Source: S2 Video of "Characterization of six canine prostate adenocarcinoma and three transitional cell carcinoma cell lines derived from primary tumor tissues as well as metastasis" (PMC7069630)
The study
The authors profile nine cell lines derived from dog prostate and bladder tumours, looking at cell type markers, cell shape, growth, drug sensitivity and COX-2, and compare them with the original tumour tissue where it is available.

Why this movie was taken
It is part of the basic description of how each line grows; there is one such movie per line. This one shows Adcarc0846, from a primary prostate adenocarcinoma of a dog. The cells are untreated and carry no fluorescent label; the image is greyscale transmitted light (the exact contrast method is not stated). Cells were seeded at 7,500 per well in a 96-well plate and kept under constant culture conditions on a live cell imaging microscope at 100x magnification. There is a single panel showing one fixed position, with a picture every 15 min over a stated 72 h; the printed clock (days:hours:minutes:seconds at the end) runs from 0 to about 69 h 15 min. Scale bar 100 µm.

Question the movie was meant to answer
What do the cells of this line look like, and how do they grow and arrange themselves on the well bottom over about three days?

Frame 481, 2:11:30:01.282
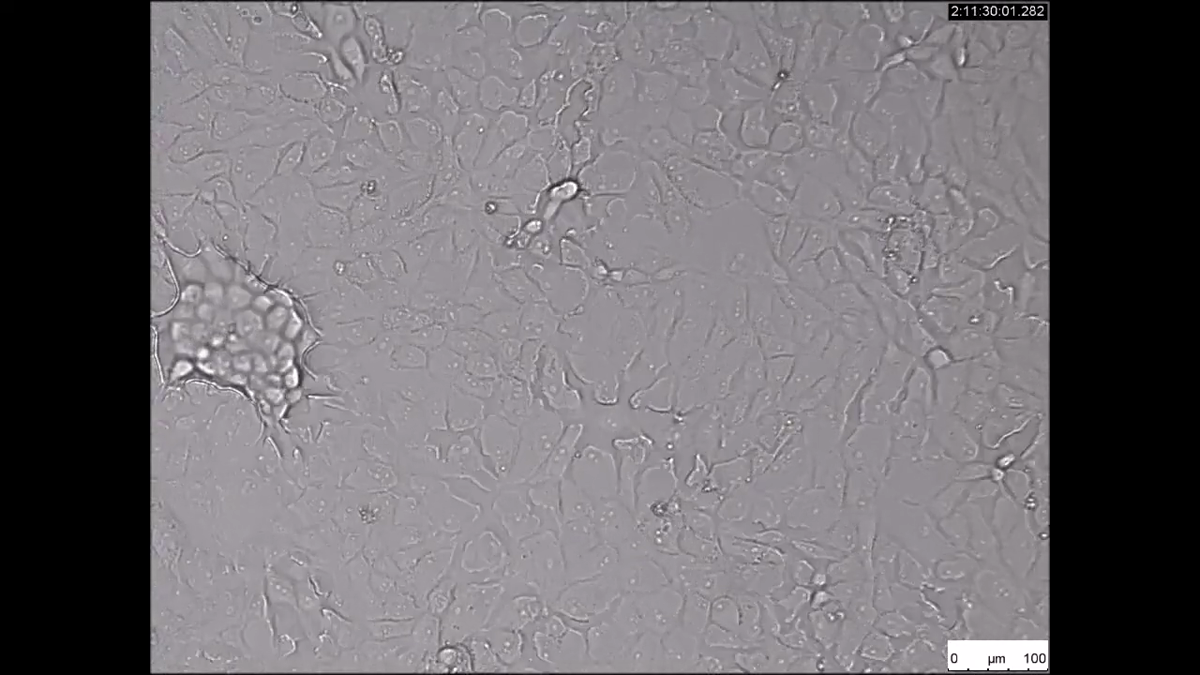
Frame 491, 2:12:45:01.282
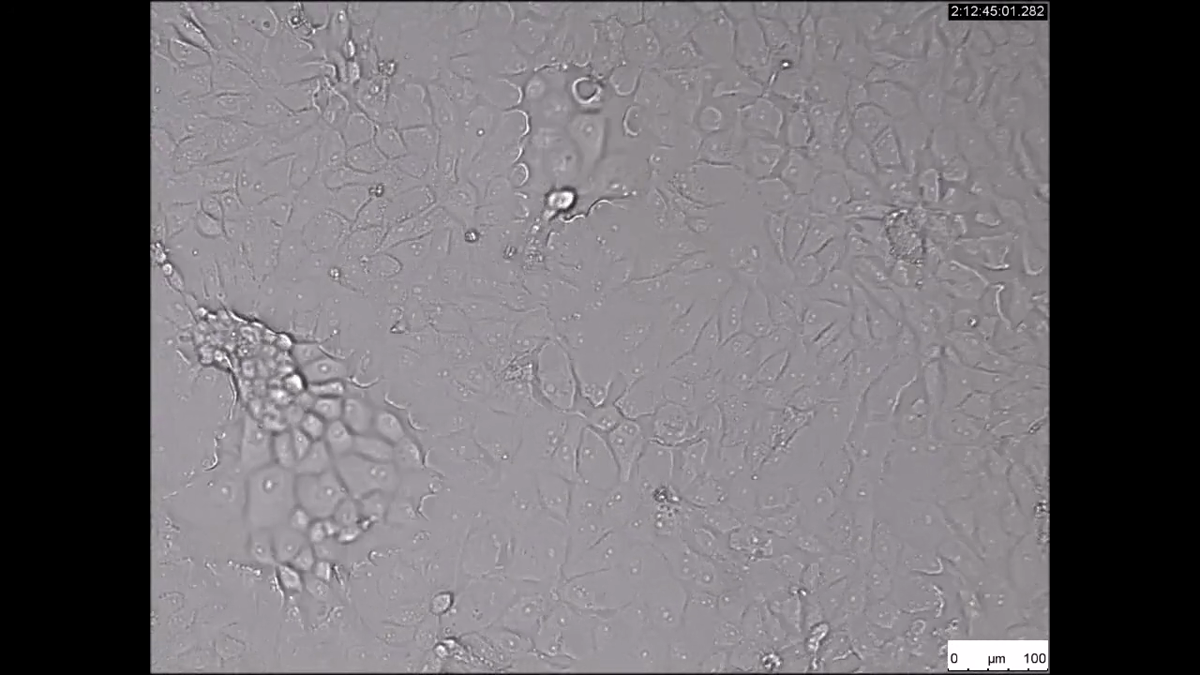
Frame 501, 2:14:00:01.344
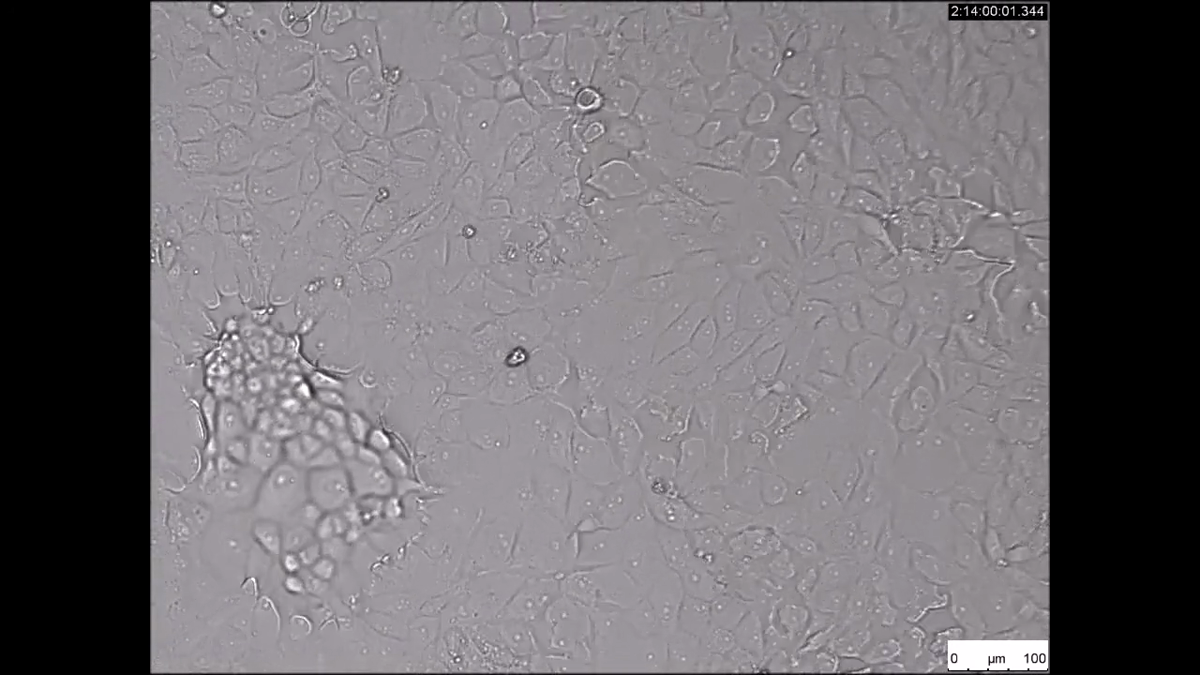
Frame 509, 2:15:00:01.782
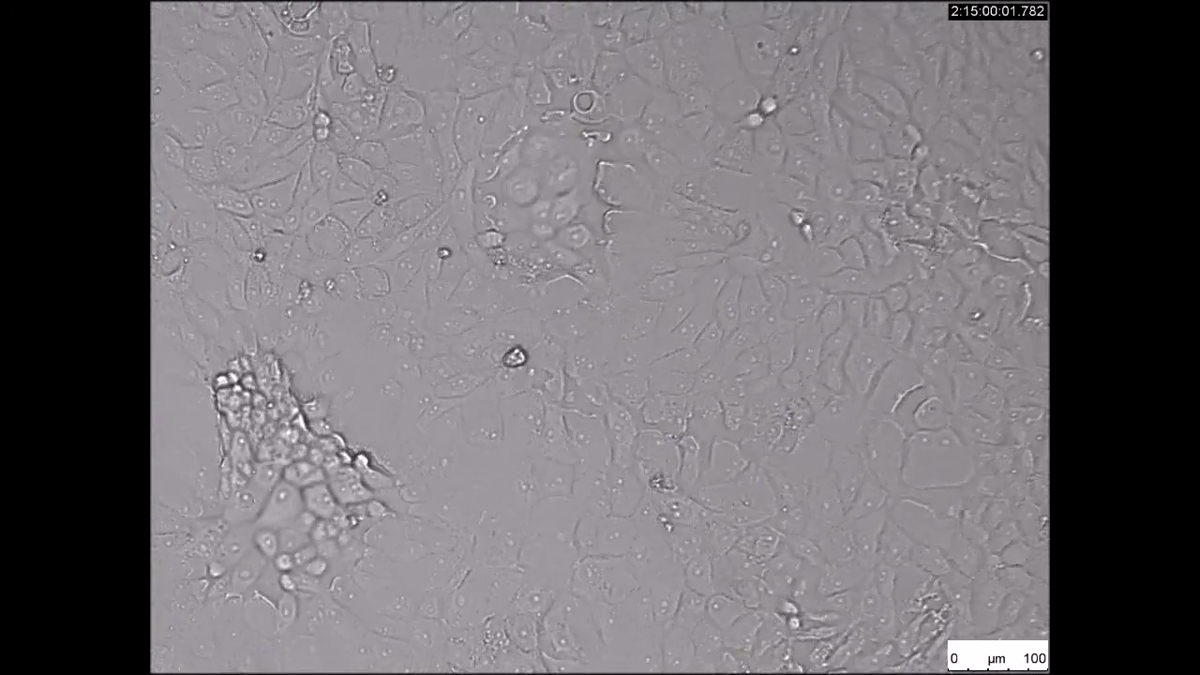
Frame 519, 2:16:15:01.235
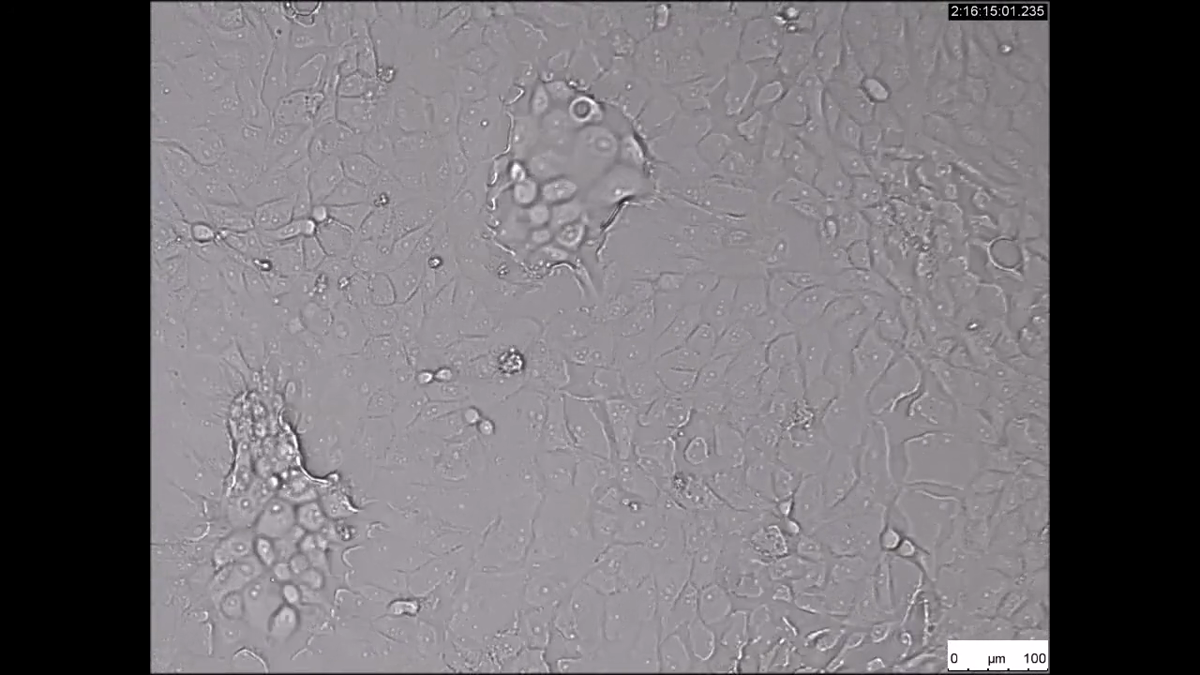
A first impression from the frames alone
The raised patch travels through the sheet as a moving blister while the cells largely stay in place. Seen: the raised zone lies at mid-height at frame 463, extends into flat sheet by frame 491, and by frames 543-559 its centre is roughly 200-300 µm further toward the lower margin. Formerly raised ground is left covered or crossed by flat sheet. A granular remnant ahead of the patch at frames 463-481 is taken in by frame 491. It stays close to the same place until about frame 527, while the tapered end retracts past it. Inference: detachment at the leading side and resettling at the trailing side move the blister, so the lifted state travels and the cells mostly do not. The notes describe advances and retreats but not this net displacement over 12 h. A travelling delamination driven by trapped fluid plus tension would be less familiar than a dome that fills and empties in one place.

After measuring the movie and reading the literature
One lifted patch shifts across a cell sheet
In one crowded layer of dog prostate cancer cells, one of three lifted patches shifted about 0.2 mm in 12 hours, gaining newly lifted cells on one side while cells on the other side were partly pulled along and partly left behind.

What is missing comes first. This movie has no height, no nuclear label and no perturbation, and the field cuts the patch at two borders. Whether one fluid-filled blister travels cannot be settled here. The case is 1 of 3 raised patches in one movie.

By the third day these dog prostate carcinoma cells form a confluent sheet, and part of it at the left border takes on a raised look: rounded, outlined, slightly defocused cells inside a scalloped edge. Its footprint does shift. The visible centre ends about 228 µm away after 12 h, and the outlines at frames 463 and 559 do not overlap. The flat sheet moves 2 µm vertically. The shift is jerky: the patch halves, suddenly lifts a large area below it (481-491), shrinks again and withdraws from above.

Do the cells stay? At the front, mostly. About three nuclei are recognisable flat and then raised at nearly the same place, and 397 tracked points of 1055 ahead of the edge moved window medians of 9-17 µm, against 7 µm in flat control sheet. At the rear, only partly. About 225 of 408 tracked points (922 seeds) ended outside the retreating patch; the others were carried in. Tracks backward from vacated ground were too few to show that the same cells resettled. The upper third moved 138 µm, about half of its edge's retreat, and debris in the path was carried some 45 µm after frame 507. Averaged over the patch, regional cell motion is about 30% of the patch's shift, perhaps more, since lost tracks may be the fastest cells. The lower third nets near zero only because it moved 44 µm up and then 37 µm down.

The first reader's observation therefore stands, and the interpretation holds in part: in-place lifting in front; pull-in, compaction and some settling behind. Settling as such is seen in another patch, which goes flat and rises again. Fluid and tension are inference. A succession of neighbouring lifts, or an off-screen larger one, is a fair rival (about 22%).

The paper says that this line tends to form piles; I found no domes or travel in the passages read. None of five other lines' movies shows such patches in sampled frames. Domes that swell and shrink are known in MDCK. What is left as new is the net shift of one footprint, a modest extension.

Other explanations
1. Cells carry the patch (collective sliding of a pile): about 10% as the main cause. For: upper third moves 138 µm; in 515-531 the 28 of 65 seeds tracked throughout move a median of 40 µm; debris is carried after 507. Against: mean cell motion is about 30% of patch motion and the lower third nets about zero; in-place lifting at 481-489.
2. A succession of neighbouring lifts, or a larger off-screen lifted area seen through the window, not one travelling body: about 22%. For: the sudden lift at 481-487 supplies much of the shift; area varies threefold; another patch falls and re-rises; both borders cut the patch. Against: an outline is found at every time point and, by eye, a crowded clump persists from about 475 to 543. Not excluded.
3. Peeling and retraction by tension, without fluid pressure: compatible with the pixels and within the favoured account. For: strands, compaction, concave edges. Against: round outlines and stretched defocused cells suggest inflation. Not testable here.
4. Drift, focus or splice artefact: about 3%. Flat sheet moves 2 µm vertically; doubled frames only.

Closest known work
Nearest opened: PMC10690596 (passages only). MDCK domes enclose fluid, depend on confluence and actomyosin, and swell and shrink slowly even untreated (it cites Latorre 2018 and Ishida-Ishihara 2020, which I did not open). Same: raised epithelial patches that fluctuate. Differs: kidney cells with domes on patterned non-adhesive spots; the passages read report no moving footprint. Left as new: a net footprint shift of about 228 µm in one patch, with regional cell motion of about 30% of it.
Not opened, abstracts only: PMC9064079 (domes in proximal tubule cells); PMC10008632 (smooth muscle sheets tear and retract into clusters); PMC8514103 (RAS turns a monolayer into a 3D aggregate).
Seven searches returned nothing on moving dome footprints; several returned mostly unrelated papers, and older dome literature was not reachable, so absence is weak evidence.

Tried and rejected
Drift: 2 µm vertically in the flat sheet; rejected as cause. Splices: only doubled frames. Long template tracks lose many seeds and favour slow cells; replaced by summed single-step flow, which is regional. Backward tracks from vacated ground too sparse to prove resettling. Automatic debris track dropped after 507 because it jumps to cells. Displacement of the other two patches was not measured. Flat-cell counts before and after not attempted because flat cells are almost invisible.

